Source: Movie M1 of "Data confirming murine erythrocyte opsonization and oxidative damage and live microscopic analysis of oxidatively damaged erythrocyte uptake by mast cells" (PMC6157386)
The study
The authors treat mouse (C57BL/6) erythrocytes with tert-butyl hydroperoxide (t-BHP) to cause oxidative damage, then co-incubate normal or damaged erythrocytes with cultured RBL-2H3 mast cells, either resting or activated by IgE receptor crosslinking, and test how the mast cells respond.

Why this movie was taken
It is the resting mast cell condition with damaged erythrocytes; companion movies use activated mast cells. RBL-2H3 cells were grown overnight on glass and are unlabelled, seen only in the grey transmitted-light image. The erythrocytes are labelled with CFSE (green), a dye that marks the cells and is not a reporter of damage or activity. Mast cell to erythrocyte ratio 1:250, 37 °C. Single merged panel, spinning-disk microscope; the related figure gives 60× magnification. One image per minute for up to 90 min; images appear repeated in the file. No clock or scale bar is visible in the frames supplied.

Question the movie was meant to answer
Do resting mast cells interact with or take up oxidatively damaged erythrocytes over this period, and does the appearance of either cell type change?

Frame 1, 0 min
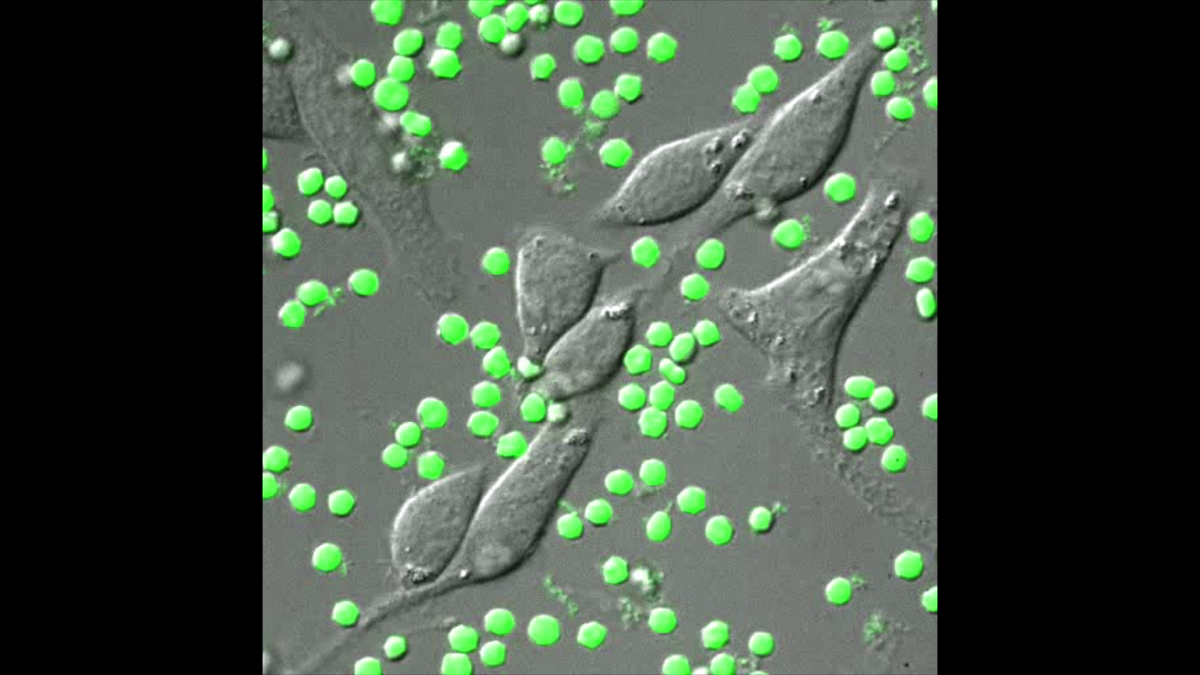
The resting mast cells sit among oxidatively damaged erythrocytes, with contact at a few edges but no clear uptake. RBL-2H3 is a rat basophilic leukaemia line used as a mast cell model. It stores mediators in secretory granules and releases them when IgE-bound FcεRI is crosslinked, and that trigger is absent here. In other work, t-BHP oxidises haemoglobin, peroxidises lipids and disrupts the membrane skeleton of erythrocytes (PMC11820542); damaged cells can expose phosphatidylserine, a signal macrophages use to clear them. The experiment asks whether such cells alone can engage an unstimulated mast cell.

The mast cells are well attached: most are spindle-shaped, often paired side by side with tapered processes, while one is triangular and another is spread very thin. Their outlines are mostly smooth, with small clusters of refractile vesicles or granules, mainly near cell ends, giving no sign of widespread degranulation.

Most erythrocytes retain CFSE and lie on the glass as rounded or blunt-cornered bodies. A few keep a disc form: one near the central mast cells lies edge-on with the dumbbell profile of a biconcave disc. Angular outlines fit damage but cannot prove it without the untreated control. Labelled shreds beside some are probably shed membrane or lysed remnants. A pale, misshapen erythrocyte is wedged between two central mast cells, but one focal plane cannot separate adhesion from early engulfment.

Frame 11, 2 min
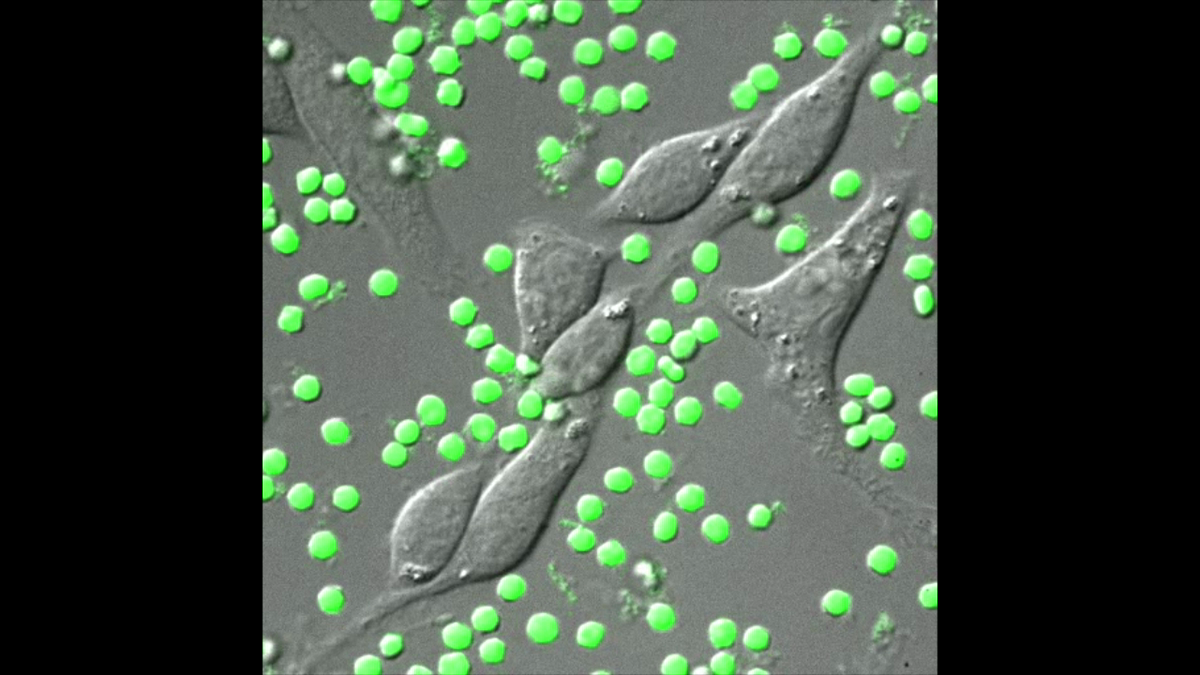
The mast cells show no visible response in these two minutes: they keep their main outlines, pairings and granule clusters, and none extends a ruffle or cup around an erythrocyte. The erythrocytes do the moving, but only some of them: about one in seven shifts by more than half a cell diameter, in different directions, while most stay nearly where they were. This fits a mixed population, some already stuck to the glass and others loosely held and jostled by slight flow or thermal motion.

Others are still settling. A blurred body above the glass at the left is gone and a sharp labelled erythrocyte lies beside its former place; another erythrocyte now lies at the lower edge of the lower mast cell pair, possibly one that slid off that cell's upper surface. Such contacts need no attraction.

By contrast, the pale erythrocytes at the junctions between the central mast cells, and one beside the upper pair, hardly move. This favours adhesion or physical trapping over chance proximity, but does not show uptake. The labelled shreds also stay put, consistent with membrane stuck to the glass.

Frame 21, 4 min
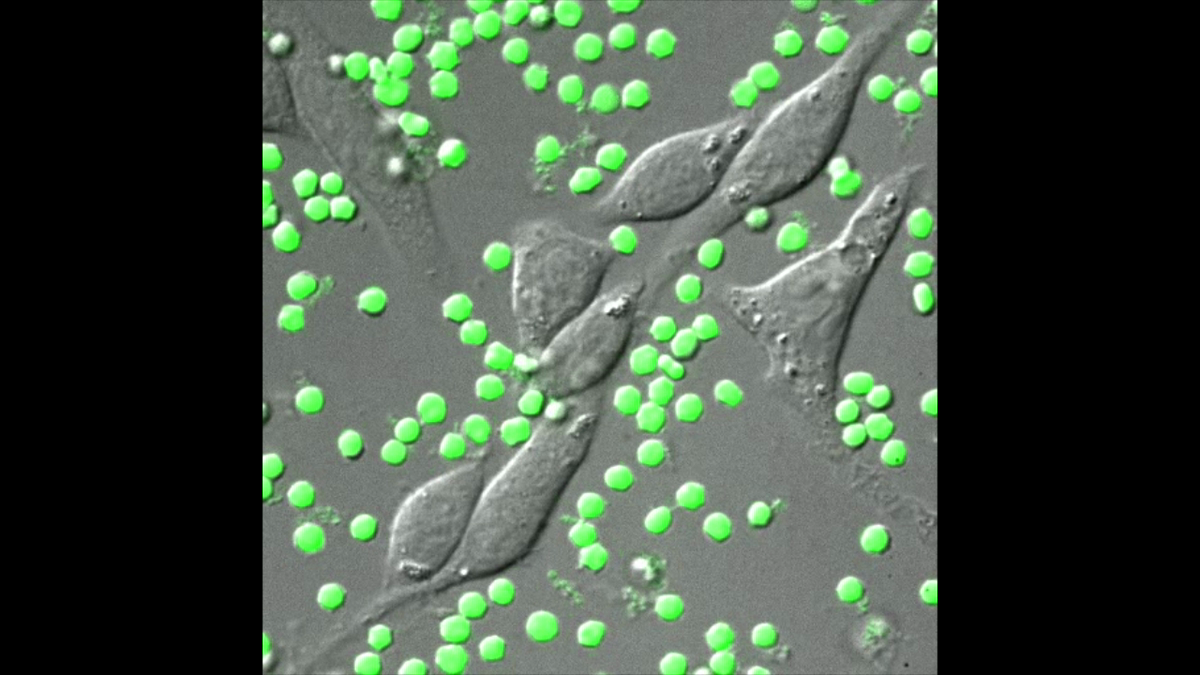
The triangular mast cell is now remodelling: its upper arm narrows, its far end tapers, and its lower margin draws in. The upper pair also sends its outer process farther along the glass. These changes fit ordinary actin-driven protrusion and retraction, which crawling cells show without damaged neighbours. A rounded, vacuole-like outline appears in the triangular cell's arm. It lacks CFSE, so it gives no evidence of a swallowed labelled erythrocyte; a fluid-filled vacuole or a surface fold is more likely.

Erythrocytes keep settling and drifting. A blurred body near the upper pair is gone, with a sharp erythrocyte now close by that probably landed from above. The erythrocyte touching the lower pair has edged away, so that contact was not firm. The pale erythrocytes at the mast cell junctions stay in place, still outside any visible engulfing cup, which continues to fit adhesion or trapping. No mast cell shows widespread degranulation.

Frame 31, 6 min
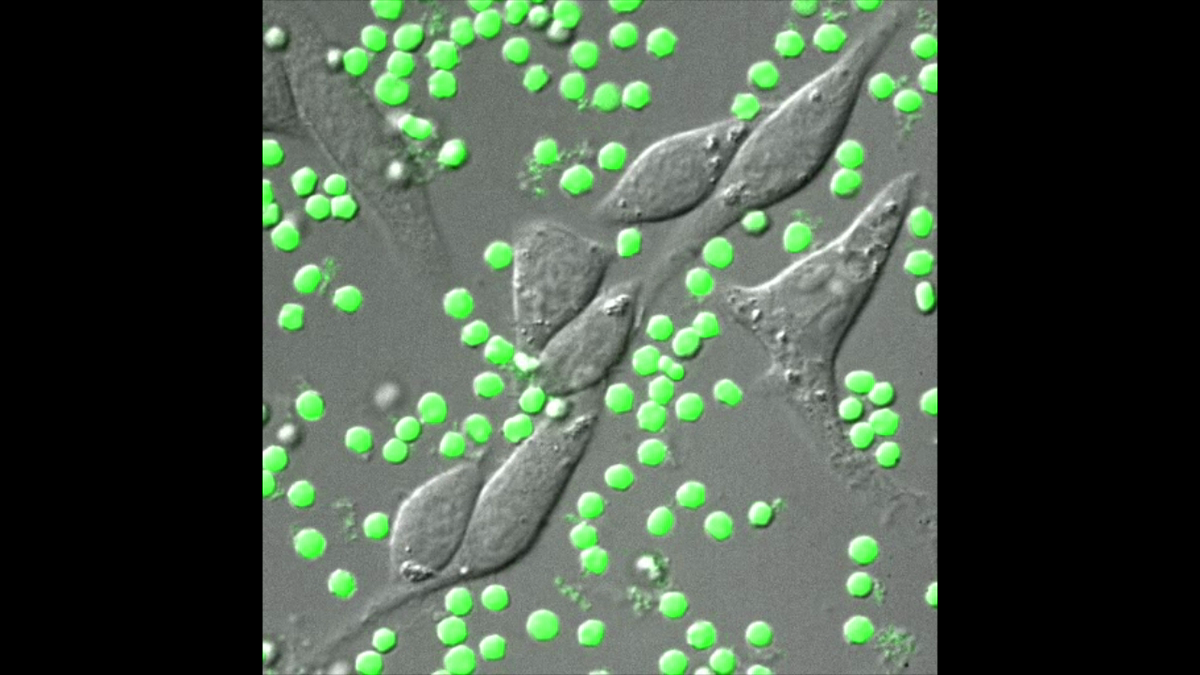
The mast cells still behave like unstimulated crawling cells, and the triangular one does most of the remodelling. Its lower end is drawn into a longer, narrower tail with ragged membrane on the glass, as when a cell retracts from an adhesive edge. The round, vacuole-like compartment in its arm is still there, roughly the size of an erythrocyte, with small vesicles alongside. It lacks CFSE, so a fluid-filled vacuole is likelier than an intact swallowed erythrocyte.

More erythrocytes are settling: a pale body beside the triangular cell's arm is replaced by a sharp, CFSE-bright erythrocyte, and new blurred ones arrive at left. The pale erythrocyte beside the upper pair also brightens, so I would revise its earlier reading: its height above focus probably explained its paleness, and firm adhesion is less certain. Drift brings another against the lower pair, without a phagocytic cup. Those at the central junctions stay put.

At lower right, a clump of labelled shreds that was already there at the start, and had a hazy halo at 4 min, now lies in focus. It is probably a lysed erythrocyte remnant tumbling near the glass rather than a cell bursting in this interval.

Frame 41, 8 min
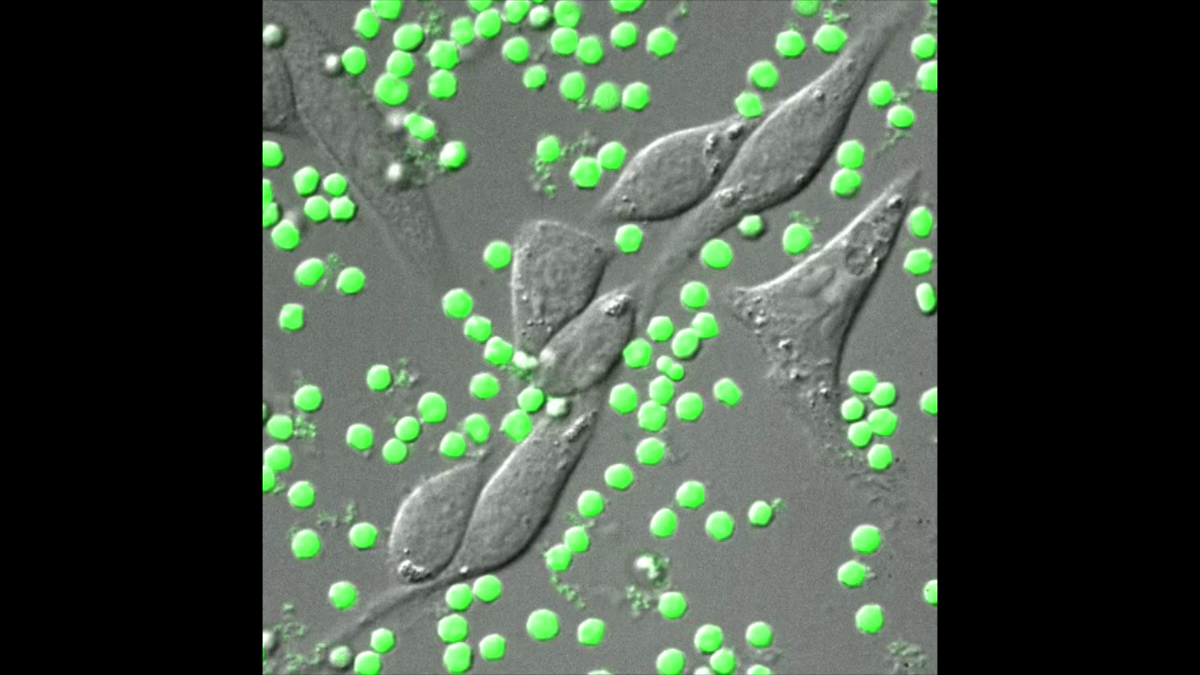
The triangular mast cell keeps drawing in the thicker part of its lower end, leaving a patchy, ragged strip of thin membrane that still runs along the glass to the edge of view, while its arm stays narrow. The round compartment in that arm persists and is sharply outlined, larger than the granules. A large fluid-filled vacuole or macropinosome is likelier than an intact swallowed erythrocyte because it lacks CFSE, though a ghost that had lost its dye is harder to exclude.

The central mast cell shows a new small, pale bump beside the wedged erythrocyte. This could be a ruffle, a bleb or overlying erythrocyte material; no cup closes around a labelled cell. Another erythrocyte has drifted against its opposite edge.

At left, two blurred bodies are replaced by sharp erythrocytes nearby, each with CFSE-labelled shreds not evident before. Settling damaged cells probably brought down shed membrane with them, so these shreds need no mast cell attack.

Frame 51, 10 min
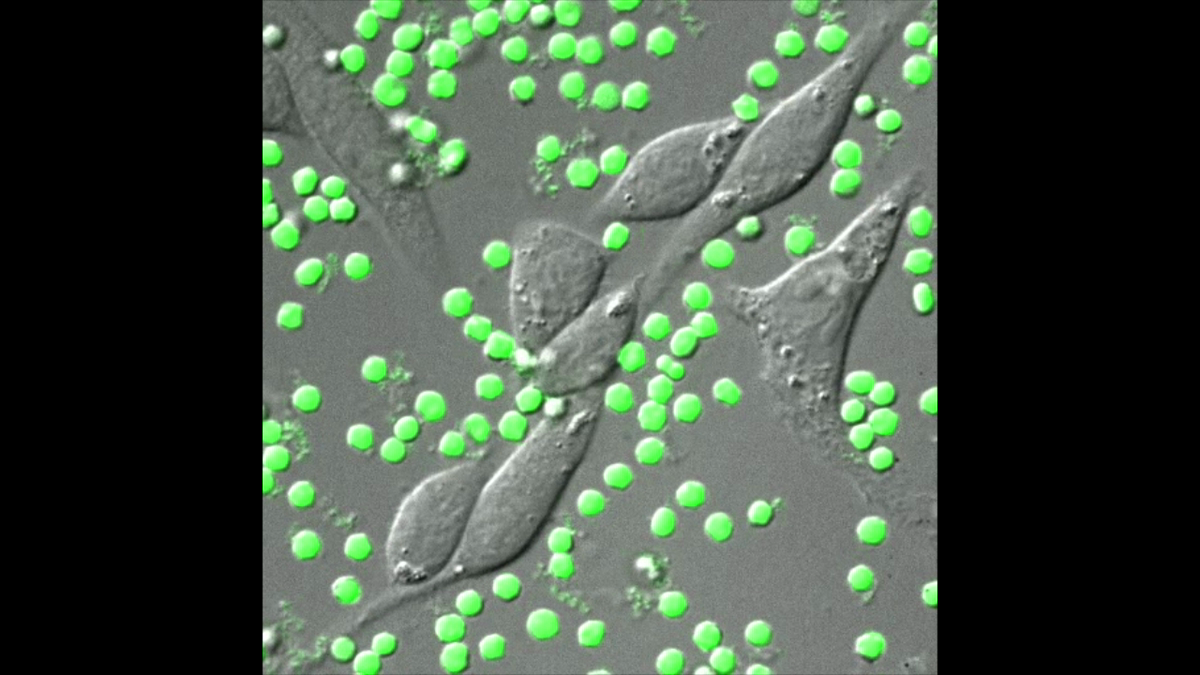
The triangular mast cell is now reshaping at both ends. The thin, irregular strip beyond its lower tail, present from the start, is faint but still spread on the glass, which looks more like an attached lamella that ruffles in place than the pure rear retraction I described at 8 min. Its arm pinches where it joins the body, and the round compartment there keeps its outline, now with granular contents. It still lacks CFSE, so a vacuole or macropinosome remains the likelier reading. The smaller central mast cell also pushes out a short, pointed process at its upper tip, away from the wedged erythrocyte, probably by local actin assembly.

Erythrocyte contacts remain mostly fleeting: the two near the lower pair's bottom edge move off, while one that has bordered the upper corner of the neighbouring central cell since about 4 min now touches it. The two pale erythrocytes at the central junctions hold their places, and the bump beside one persists without growing into a cup. This again fits sticking or trapping. Granule clusters remain in place, so I see no degranulation or uptake.

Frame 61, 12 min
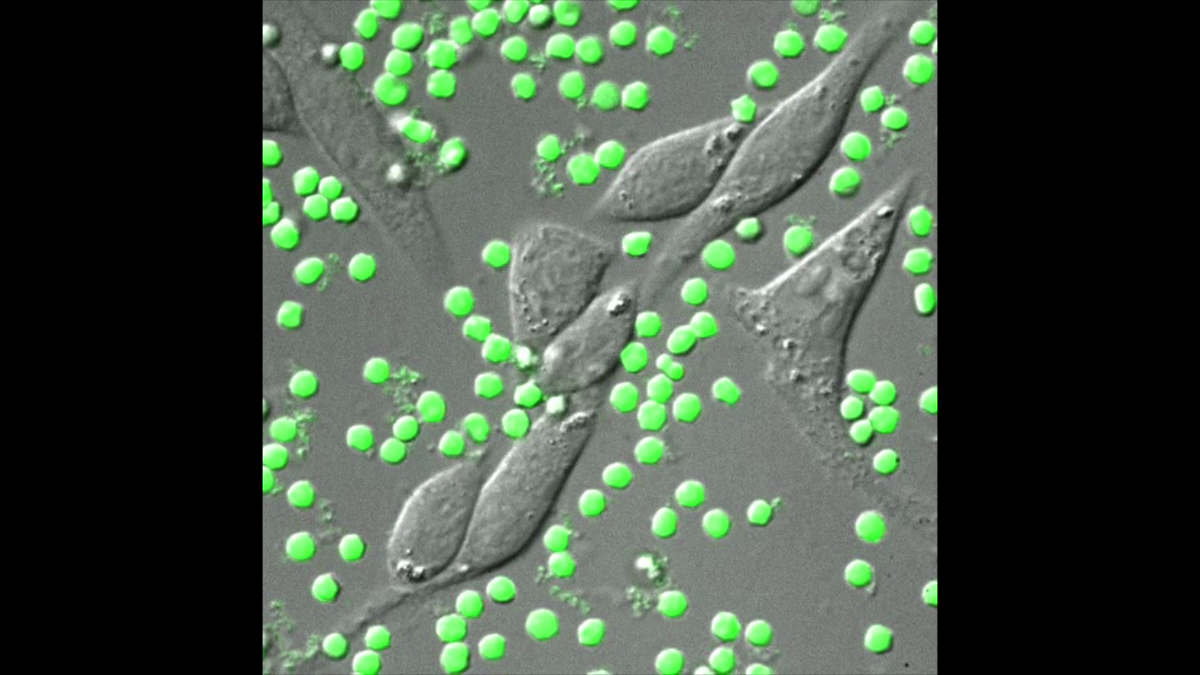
The triangular mast cell has straightened the side of its arm that was pinched at 10 min, leaving a taut edge, as expected when actomyosin tension pulls a cortex between adhesions. The irregular sheet beyond its tail now looks fainter and narrower, so advance there has not been sustained. Rounded outlines remain in the arm and fainter ones appear where it joins the body. They carry no CFSE, so vacuoles or surface folds remain likelier than swallowed labelled erythrocytes.

The smaller central mast cell has lost its pointed tip process, a brief protrusion that failed to stabilise. The erythrocyte at its neighbour's upper corner has moved off, another now sits close to the small cell's outer side, and the two pale ones at the central junctions stay put with no cup forming.

Some CFSE-labelled shreds near the lower pair shift and change shape, so my 2 min view that they are firmly stuck was too broad; some are loose or only tethered. Granule clusters persist, with no sign of degranulation.

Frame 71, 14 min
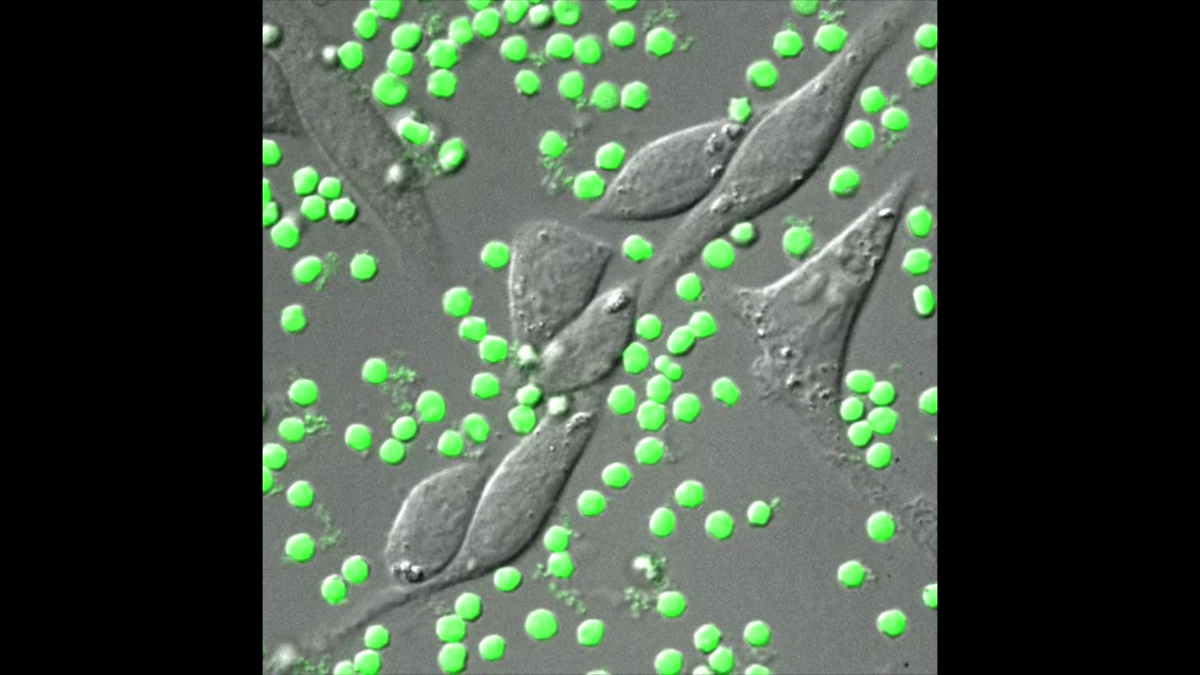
The triangular mast cell is still testing its footholds. Its lower left margin is now folded into a ragged, ruffle-like fringe while the tail beyond it narrows. A patch of irregular thin membrane stands out farther along the tail's path, so my 12 min view that this outer sheet was fading was premature. Local ruffling of a thin lamella is likely, although retracting membrane could look similar. The arm's edge bends inward slightly again, suggesting that its tension fluctuates.

Erythrocytes drift into new contacts: one reaches the inner tip of the upper pair, and another nears the lower pair's process. Neither mast cell forms a cup. The erythrocyte in the upper pair's notch now looks more star-shaped. This may be crenation, which oxidative damage can cause, but rotation of an already spiky cell could show the same thing.

The pale erythrocytes at the central junctions stay put, and the granule clusters persist, so uptake and widespread degranulation remain unseen.

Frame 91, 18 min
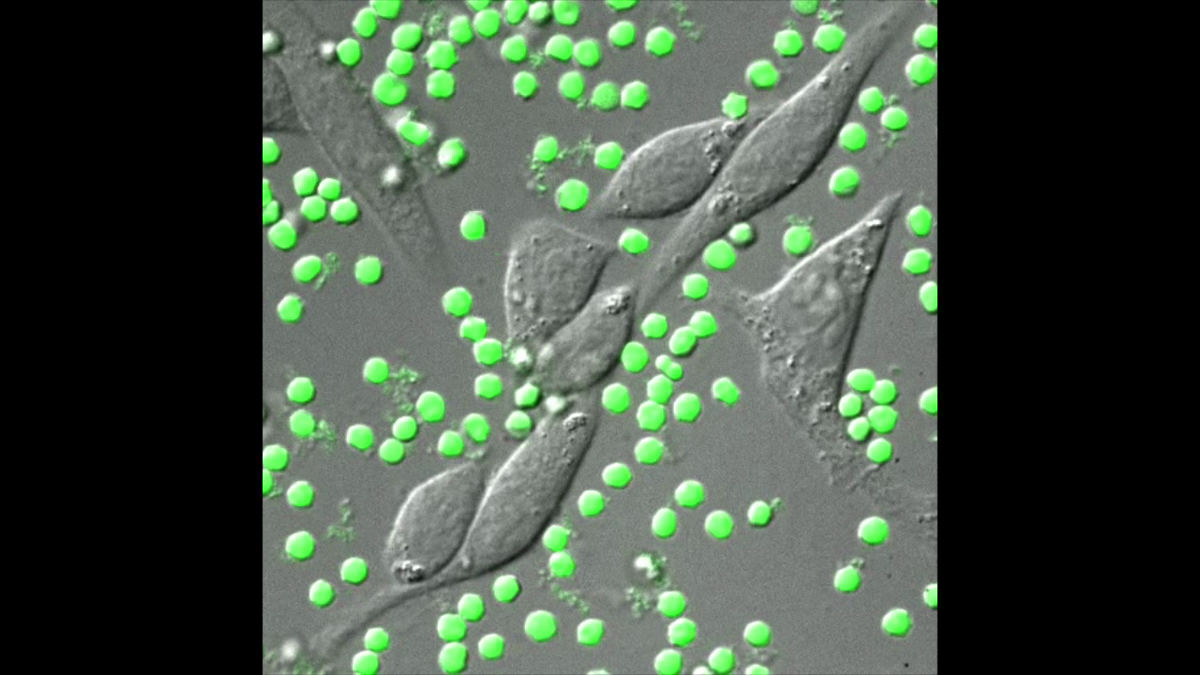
The triangular mast cell now shows a clearer direction of travel, with its arm tip pulling back toward the body while a thin, ruffled sheet widens at the lower tail. The fringe on its lower left margin has smoothed, so the narrowing I stressed at 14 min was temporary. Forward actin assembly with actomyosin retraction behind would produce this pattern, though no erythrocyte appears to guide it. The large compartments in its arm are less distinct, and faint rounded outlines lie in the body. These could be nuclear structures coming into focus or displaced vacuoles, and they lack CFSE.

Two contacts break: the erythrocyte at the upper pair's inner tip moves off, and another leaves the upper central mast cell's outer edge late in the interval. The erythrocyte in the upper pair's notch stays star-shaped, which makes crenation likelier. The pale erythrocytes at the central junctions remain lodged without a visible cup, and granule clusters persist, so engulfment and widespread degranulation remain unseen.

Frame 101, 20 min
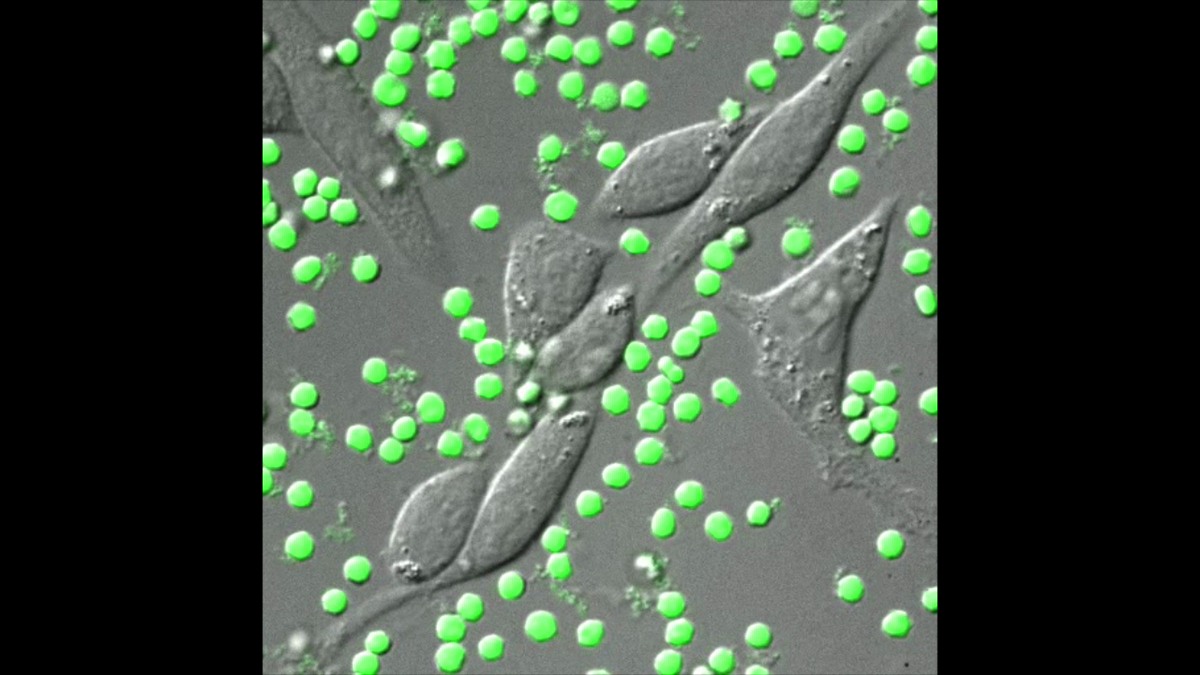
The triangular mast cell keeps ruffling its tail: the thin, ragged sheet is broad and rough, while the straight edge of its arm bows inward again. The sheet has reached the edge of view since the start, so net advance cannot be judged here; what shows is continued membrane activity at that end and fluctuating cortical tension at the other. The rounded outlines in its body persist without CFSE, favouring a nucleus with nucleoli over displaced vacuoles.

In the upper central mast cell, the smooth rounded compartments near its outer edge give way to a cluster of small refractile granules. Vesicle traffic or a slight focus change could explain this; nothing is seen leaving the cell, so it is not evidence of degranulation. The cell's thin lower margin now runs beside the wedged erythrocyte instead of ending above it, probably a lamella spreading along or under it.

Two erythrocytes just below the central junction look paler, as does the star-shaped one in the upper pair's notch. Rising out of focus, perhaps onto mast cell edges, is likelier than simultaneous dye loss, but lysis remains possible. No cup surrounds them. Another erythrocyte drifts toward the upper central cell's top edge.

